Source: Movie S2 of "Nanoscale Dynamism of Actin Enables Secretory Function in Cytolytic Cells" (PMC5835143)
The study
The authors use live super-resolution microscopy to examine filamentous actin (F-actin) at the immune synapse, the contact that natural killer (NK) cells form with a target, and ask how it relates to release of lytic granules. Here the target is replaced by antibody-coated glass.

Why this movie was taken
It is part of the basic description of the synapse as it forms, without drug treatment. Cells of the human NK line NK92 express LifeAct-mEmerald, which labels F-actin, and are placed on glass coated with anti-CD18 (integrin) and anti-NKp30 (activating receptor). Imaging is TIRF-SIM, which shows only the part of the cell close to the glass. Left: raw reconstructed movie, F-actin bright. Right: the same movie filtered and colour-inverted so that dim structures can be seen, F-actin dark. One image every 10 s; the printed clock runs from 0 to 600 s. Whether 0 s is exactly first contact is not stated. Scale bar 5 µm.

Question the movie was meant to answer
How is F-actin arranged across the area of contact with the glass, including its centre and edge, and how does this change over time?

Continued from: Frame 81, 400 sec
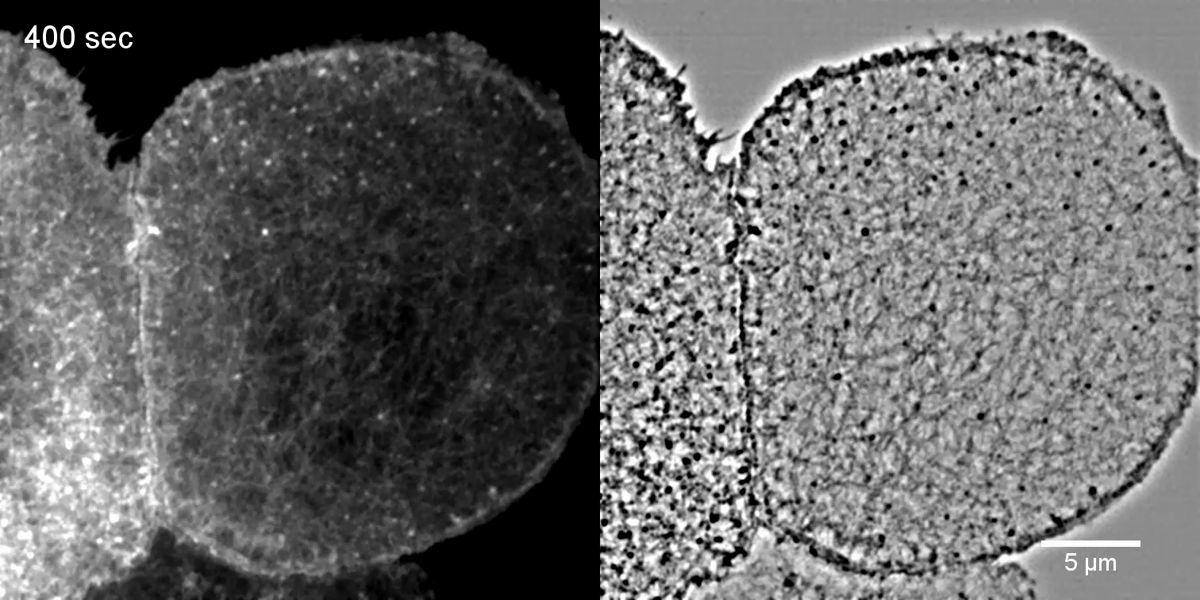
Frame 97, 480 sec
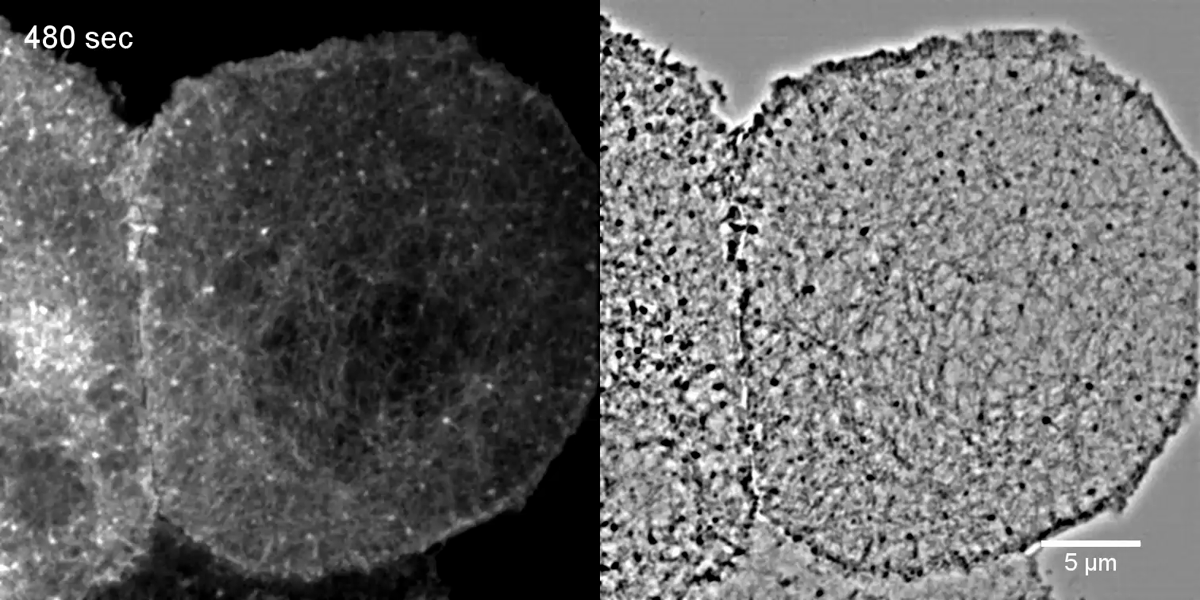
The NK cell, holding an almost constant footprint, first adds more actin around its centre and then loses some within it, so the sparse centre stands out more clearly. The centre was already dimmer than its surroundings at 400 s. Until about 440 s the whole interior gained actin, the surrounding mesh by about a third and the centre by a similar fraction. A dim zone then looked roughly 8–10 µm across and sharply bordered at 440–460 s. From 440 to 480 s the centre fell by about a quarter and the surrounding mesh by less than a tenth, though the zone's border became less even. Curved strands stayed resolved inside it, so the centre was thinned rather than emptied. Local disassembly, filament redistribution or slight membrane lifting could each explain the later thinning. The more open mesh might ease granule access, but granules are unlabelled.

The rim kept weakening: the dense arc opposite the scale bar lost its distinctness, leaving a thin, ruffled margin. Short radial ribs appeared on the scale-bar side around 440–460 s, then faded. Puncta faded opposite the scale bar but became more numerous near the neighbour until about 470 s; some held position, supporting anchorage.

The neighbour lost its retraction spikes, and the cells zippered about 2 µm farther together at that end. Its own actin also thinned in patches, while a fine dark gap along the border shows the cells remain separate. The third cell, beside the scale-bar edge, dimmed.

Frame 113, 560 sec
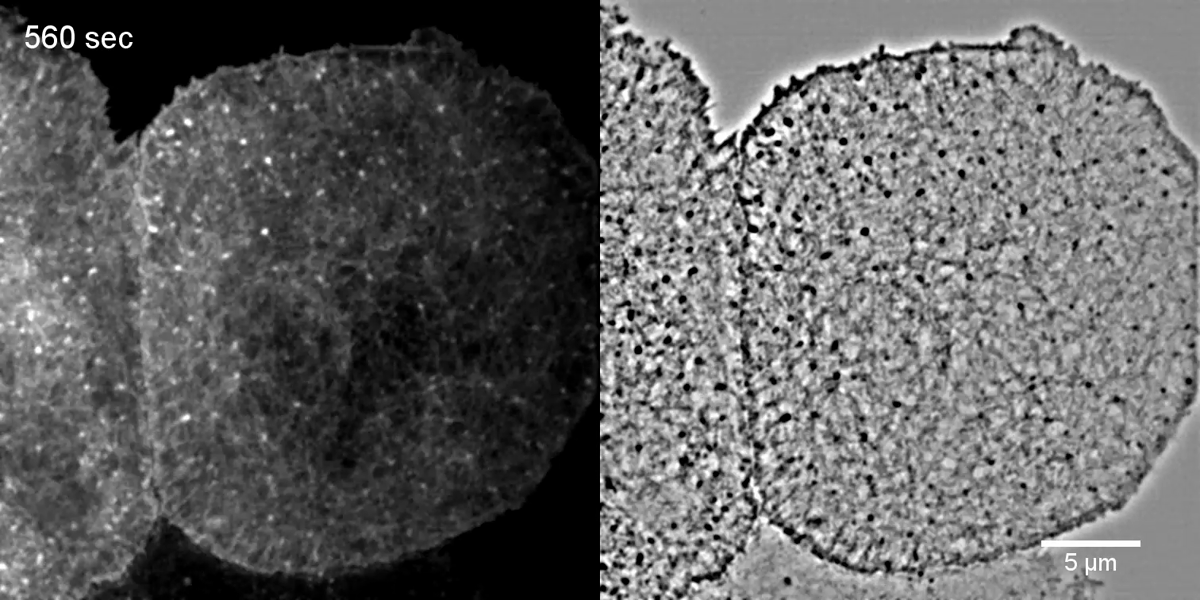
The NK cell is rebuilding actin foci and reshaping its sparse centre within an almost constant footprint. Puncta multiplied and brightened, mostly after 530 s, between the neighbour's border and the centre. One focus held its place throughout, dimming until about 510 s and then brightening with its surroundings, again suggesting anchorage. The mesh brightened too, most clearly by about a third on the side opposite the scale bar after 510 s, while the side away from the neighbour dimmed. This uneven pattern argues for local actin assembly rather than a general signal change, though the membrane pressing closer to the glass could contribute.

The dim centre persisted until about 540 s, then became patchy by 560 s as a curved, swirl-like band of strands crossed it. The openings in the mesh therefore shift by filament turnover, sliding or both.

Opposite the scale bar, the edge drew back roughly 0.5 µm and sharpened into a thin line, perhaps a contractile cortex, while one small lobe about 1 µm long protruded beyond it from 530 s.

The neighbour also retracted slightly, showing short spikes from 490 s. The actin tangle on the border dispersed, and a strip of the neighbour beside it dimmed, through actin loss or lift-off from the glass. The third cell lost most of its remaining signal by about 540 s, yet the NK cell's edge did not advance there.

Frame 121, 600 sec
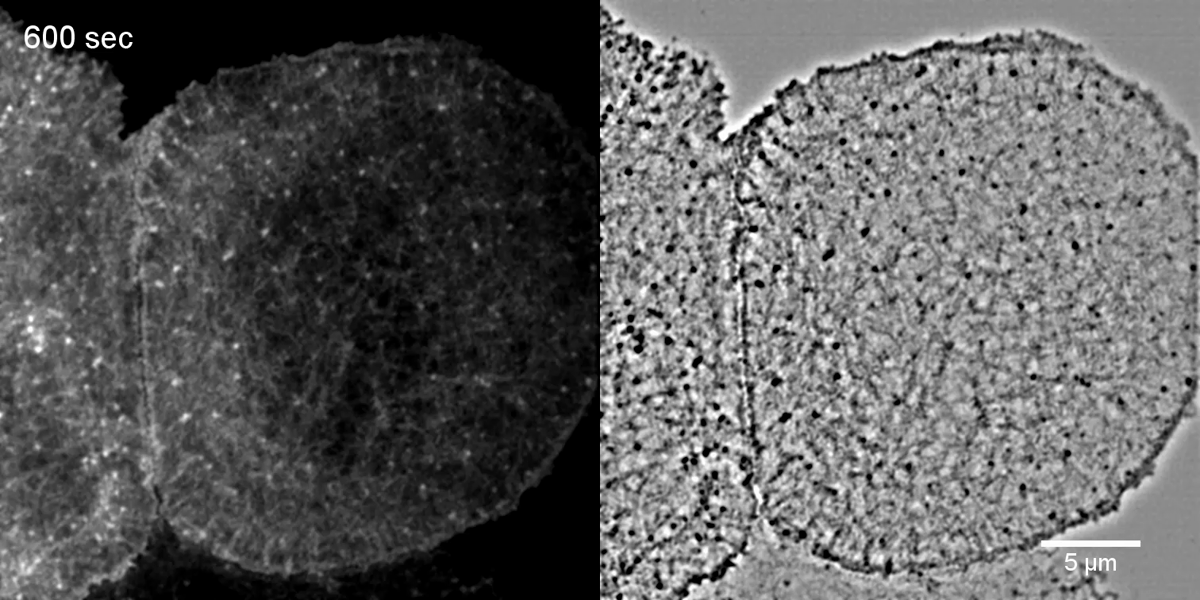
The NK cell ends the recording still remodelling, with an almost fixed footprint and a thin-rimmed synapse built largely of mesh. F-actin signal fell unevenly across the contact: by nearly a third on the side opposite the scale bar, by about a fifth near the neighbour, and hardly at all on the side away from the neighbour. Many foci that had multiplied on the neighbour's side dimmed, but most remain detectable. The brightest isolated one lost brightness after about 580 s while keeping both its place and its contrast with the surrounding mesh. Its dimming therefore follows the local mesh rather than showing a separate breakdown of the focus. The neighbour dimmed by about a fifth as well, so bleaching or a small focus change may contribute alongside actin loss.

The swirl dispersed and the sparse zone widened to roughly 9 µm, chiefly because the mesh opposite the scale bar thinned, yet crossing strands still span it. The centre therefore remains a mesh rather than a cleared hole; whether granules pass through its gaps is untested here.

Opposite the scale bar, the margin beside the small lobe advanced by up to about 0.9 µm, absorbing the lobe into a dim, continuous fringe. The contact can thus still protrude weakly after retracting.

The neighbour also re-advanced slightly near the cleft. Its dim strip became less distinct as the rest of that cell dimmed towards it, without regaining actin. A sharper dark gap between paired cortical lines confirms that the cells remain separate.

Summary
An NK cell builds its synapse by spreading on activating ligands, then remodels the F-actin within it. At 0 s LifeAct-mEmerald showed only separate protrusions. Actin foci gathered into a compact patch by 40 s, and after 60 s sheets pushed out rapidly, merging into one continuous front by about 110 s. A dense actin band travelled with this front, probably through Arp2/3-driven assembly, while the interior behind it thinned to puncta and faint strands (130 s).

Spreading slowed from 150 s, when a neighbouring cell met one side, and nearly stopped by 240 s. The scale-bar side stalled by about 180 s, before a third, dimmer cell reached it, so blocking by neighbours is not the whole cause. Meanwhile central puncta thinned and curved, crossing filaments formed a sparse mesh (170–190 s). Between 240 and 320 s the broad rim collapsed to a thin margin. From about 290 to 440 s actin signal rose across the interior, several-fold in the centre, and the mesh became denser. From 400 to 600 s the footprint barely changed, but mesh signal and puncta rose and fell regionally, and the dim centre changed in size and sharpness without closing. Actin at this synapse therefore kept remodelling after spreading ended.

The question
The movie answers this clearly for overall arrangement and timing in one cell, and partly for mechanism. Early on, F-actin is densest in a broad peripheral band, with puncta inside it (130 s). By 190 s band, puncta and a sparse central mesh coexist. By 400 s a thin rim surrounds a mesh spanning the contact, with the centre at a little over half the signal of the mesh around it, and at 600 s the centre is still crossed by filaments. The centre is thus dim but never seen to be cleared of actin once spread. This agrees with other high-resolution work on NK synapses, which found F-actin throughout, with small gaps (PMC3172191, PMC3172219).

TIRF cannot separate actin change from membrane lifting or settling. Bleaching may add to dimming but cannot explain the interior's recovery after 290 s. Arp2/3, formins, myosin and granules are unlabelled, so what builds the mesh and whether granules pass through it remain untested. Part of the edge also leaves the field from about 160–170 s.

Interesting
1. Many actin puncta held position while the rim advanced past them, and some later brightened or faded in place. Throughout, roughly 40–60% of foci still had a counterpart within 0.2 µm after 40 s, against about 4% by chance. They may be anchored at integrin or NKp30 contacts, or be microvilli pressed end-on; in T cells, WASP builds similar foci at receptor microclusters (PMC4355629). I am confident of their stability, unsure of their identity. Two-colour imaging with a membrane marker, talin or NKp30, plus Arp2/3 or WASP inhibition, would test this.

2. Star-like strand clusters formed around central foci at 280–300 s, one on a focus that appeared at about 270 s and stayed in place. Foci may nucleate or gather filaments, seeding the mesh before it thickened. I am moderately sure of this episode, but not of its role or of a later recurrence at 380–400 s; chance crossings could look similar. Faster imaging with labelled formins, Arp2/3 and myosin, with inhibitors, could tell.

3. The meeting cells formed a long, nearly straight border without visibly overlapping, and fronts slowed there. This could be mechanical blocking or contact-dependent signalling, but the scale-bar edge also stalled while free. I am confident of the border, unsure of its cause. Comparing isolated cells, inert micropatterned barriers and a second membrane colour would separate these.

